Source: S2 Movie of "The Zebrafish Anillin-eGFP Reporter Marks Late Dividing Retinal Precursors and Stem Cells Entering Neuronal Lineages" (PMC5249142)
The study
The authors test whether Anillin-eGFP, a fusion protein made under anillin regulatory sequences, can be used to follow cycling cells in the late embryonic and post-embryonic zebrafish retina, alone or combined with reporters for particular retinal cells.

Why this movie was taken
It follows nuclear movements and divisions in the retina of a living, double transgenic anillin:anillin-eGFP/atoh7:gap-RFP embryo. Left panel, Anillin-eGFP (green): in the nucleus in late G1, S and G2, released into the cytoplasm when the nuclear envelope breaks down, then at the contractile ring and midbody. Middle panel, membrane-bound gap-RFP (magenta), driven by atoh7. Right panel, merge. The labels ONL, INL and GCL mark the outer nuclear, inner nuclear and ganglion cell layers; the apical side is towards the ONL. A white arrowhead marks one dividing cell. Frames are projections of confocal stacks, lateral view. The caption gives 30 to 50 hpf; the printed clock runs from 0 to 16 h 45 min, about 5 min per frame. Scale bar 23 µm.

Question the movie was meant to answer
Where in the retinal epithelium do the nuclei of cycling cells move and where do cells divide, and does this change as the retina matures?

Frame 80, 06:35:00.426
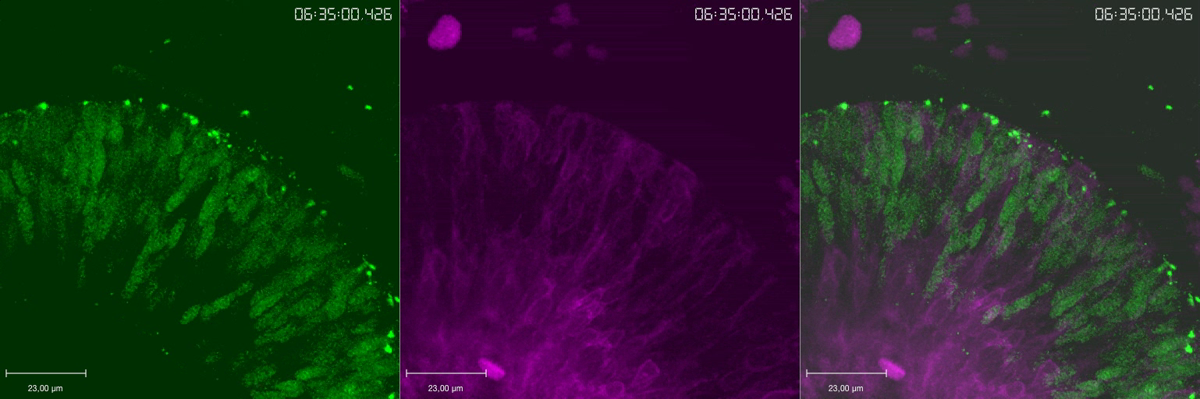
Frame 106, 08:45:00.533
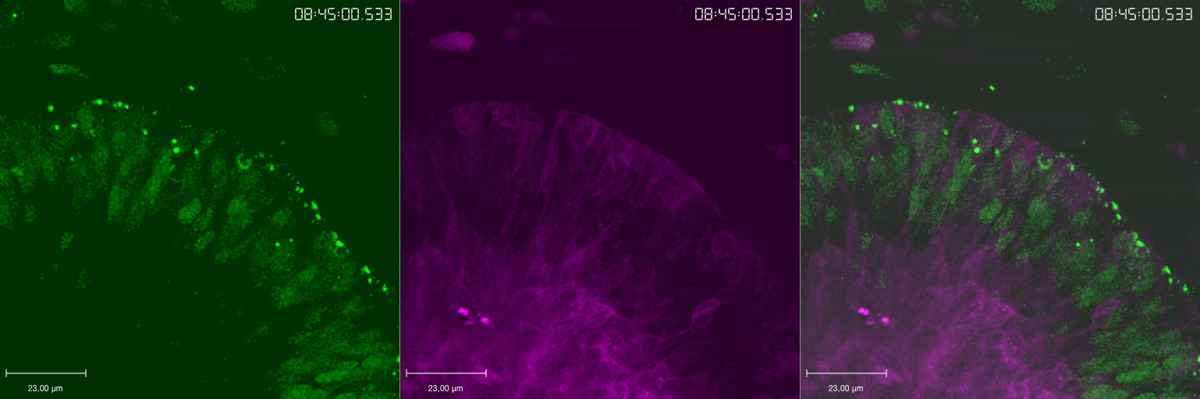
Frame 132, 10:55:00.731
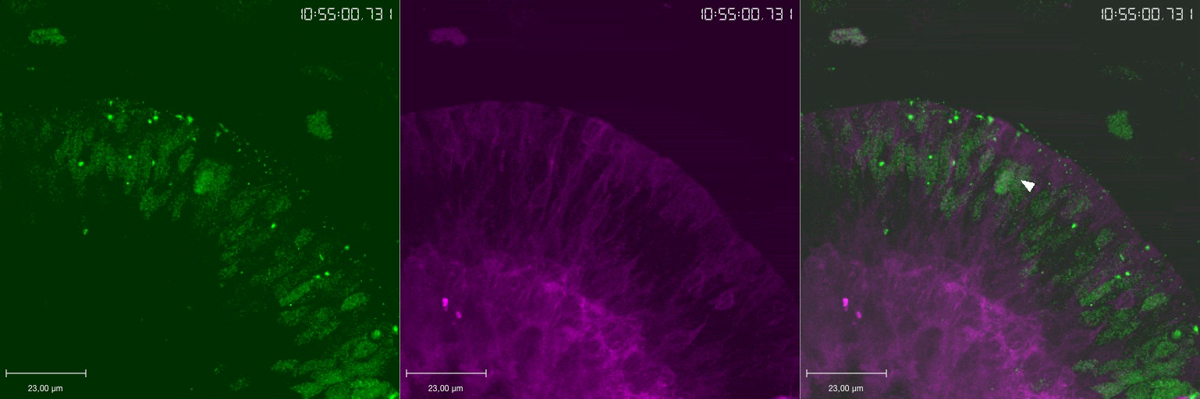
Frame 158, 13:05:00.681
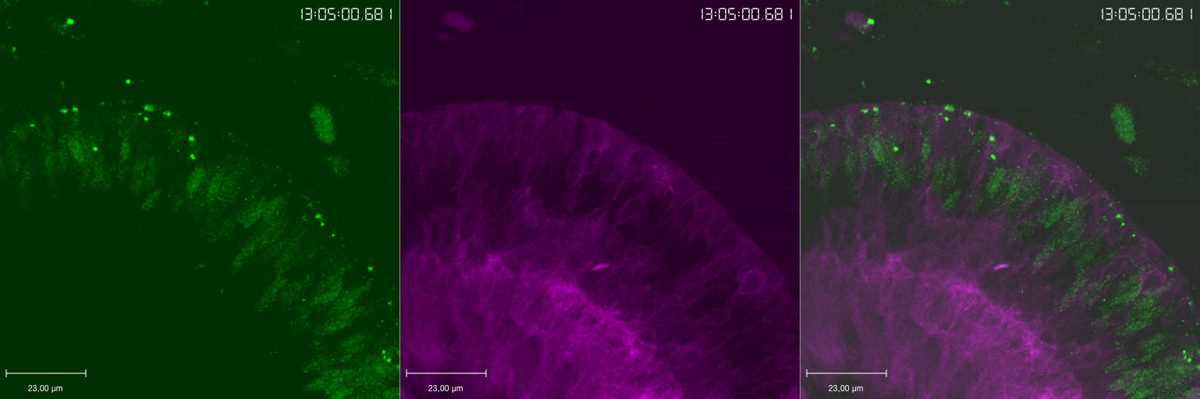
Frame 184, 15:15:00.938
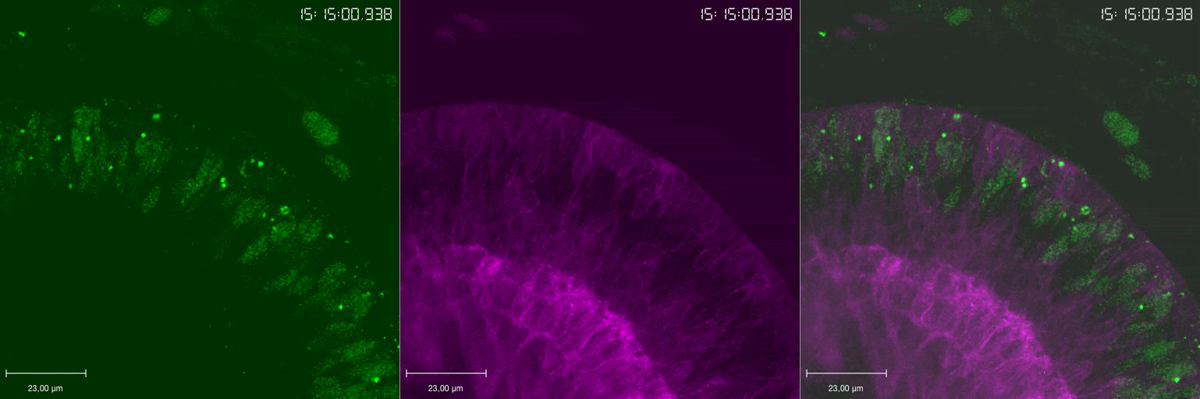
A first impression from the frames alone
A progenitor nucleus runs apically, stops short of the surface and divides subapically. Seen: a spindle-shaped Anillin nucleus about 27 µm deep moves about 13 µm apically in 25 min and becomes oval. Its Anillin spreads at about 11 h, then condenses through a cup into a compact spot about 9-12 µm deep. Known: G2 nuclei in younger retinal neuroepithelium normally finish this run at the apical surface. Inference: the run and the site of mitosis are uncoupled here. Mitotic entry may precede arrival, postmitotic photoreceptor precursors may block the way, or this may be a committed precursor that has lost its apical attachment.

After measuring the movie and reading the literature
Late dividing retinal cell stops below the surface
In a maturing fish retina, one cell nucleus rests deep in the tissue, rushes about 13 micrometres outward in 25 minutes and then divides about 10 micrometres below the outer surface, an event the authors themselves marked and which resembles the known behaviour of committed nerve-cell precursors.

The tests that would decide cause and cell type, namely an unprojected stack and markers for fate and apical attachment, cannot be run on this file. What follows concerns one cell of one tracked.

In the projected image the first reader's observation holds. From about frame 102 to 125 a spindle-shaped Anillin nucleus sits deep, its centroid near 28 µm under the apical edge. In the next 25 minutes it climbs to 14.8 µm and rounds up. A radial kymograph shows one unbroken trace. Its Anillin disperses at frame 133, two furrow spots appear at 135, and from 136 to 140 a single spot lies 9-10 µm deep. Surface spots at 0-4 µm in the same sector and hours show that the method also sees apical cases. A dim neighbour touches the cell, so mixing of cells or of z levels is unlikely rather than excluded.

Does the tissue shift with it? Lasting Anillin spots at 7 µm or deeper were 12 of 49, 8 of 30, 13 of 31 and finally 13 of 20 in four successive windows from frame 90. The rise is clear only late, shrinks at a low detection threshold, and counts spots rather than verified mitoses. An earlier whole-movie figure is withdrawn because the edge fit fails before frame 60. In S1, at 28 hpf, the arrowed division is at the surface, and published G2 runs at 28-32 hpf consistently end there.

The authors already report this event: their arrowhead 'points at a cell undergoing non-apical mitosis', which the text relates to committed horizontal precursors. Their figures show subapical pH3 cells, dividing horizontal cells, a non-apical dividing ptf1a cell and counts of apical and non-apical cycling cells. The path is known too: ptf1a cells go basally, return apically and divide in the horizontal layer without reaching the surface, and horizontal precursors round up and divide en route.

So the observation is right, and 'run and site of mitosis are uncoupled' restates it. Of the three causes offered, a committed precursor is best supported, but by the literature, not by a marker here. Blocking by photoreceptor precursors is untested. Against a horizontal precursor, weakly, are the lack of a distinct RFP ring, unlike the paper's 3 dpf example, and the apically placed midbody, as in apical progenitors. One projected cell cannot decide.

Verdict: a real event, marked and reported by the source paper, of a known kind. Only the numbers for this one cell are added.

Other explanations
These overlap and do not sum to one. 1) Projection artefact: the division touches a curved apical surface at another z. The decisive test (unprojected stack) cannot be run. Against: contemporaneous surface spots lie on the fitted edge and this one lies 9-13 µm inside; fixed single sections show pH3 cells in the equivalent position (Fig 2), though in other animals. About 0.07. 2) Run and furrow belong to different cells: a dimmer neighbour abuts the cell at frames 126-134. Against: the bright nucleus vanishes as the cloud appears and the furrow forms within that cloud. About 0.08. 3) Ordinary progenitor blocked by photoreceptor precursors, or entering mitosis too soon: an RFP-rich layer lies above, but no ablation, attachment or cell-cycle marker. Against a complete block: other divisions reach the surface nearby. Untested, about 0.15. 4) Müller-type precursor, raised by the paper: no marker, about 0.05.

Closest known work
Nearest: PMC5249142 (opened), same cell, marked as non-apical mitosis; no trajectory numbers. Next: PMC2746205, Jusuf & Harris 2009 (opened): ptf1a:GFP cells migrate basally, move back apically to the horizontal layer and divide there, never returning to the surface; same path, but with the fate marker that is missing here. PMC9208757, eLife 2022 (opened): horizontal precursors go deep, turn apically, round up and divide at diverse INL depths after losing apical attachment; one cell's speeds span 0.06-4.44 µm/min, which includes the 0.5 µm/min mean here. PMC2791877, Norden 2009 (opened): at 28-32 hpf G2 runs last 14 ± 8 min (5-30) and consistently end at the surface; duration matches, end point differs. PMC5356445 (opened): non-apical progenitors in zebrafish brain and spinal cord, with or without apical attachment. Weber 2014 (not opened; not found; cited): the title ties mitotic position of committed precursors to tissue maturation; its crowding argument is from memory. Left as new: only the numbers for this one cell.

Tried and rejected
A per-column edge finder picked inner structures and was replaced by an arc fit. Two scripts failed on an array-shape error and were rerun. The whole-movie rise in deep spots (13% to 67%) used a late arc on early frames; refitting failed before frame 60, so only frames 90-202 are kept. RFP ring: not distinct, but the projection is too crowded to call the cell negative. Kymographs at six other angles and a look at frames 76-92 were too crowded to count further complete run-then-subapical-division cases.

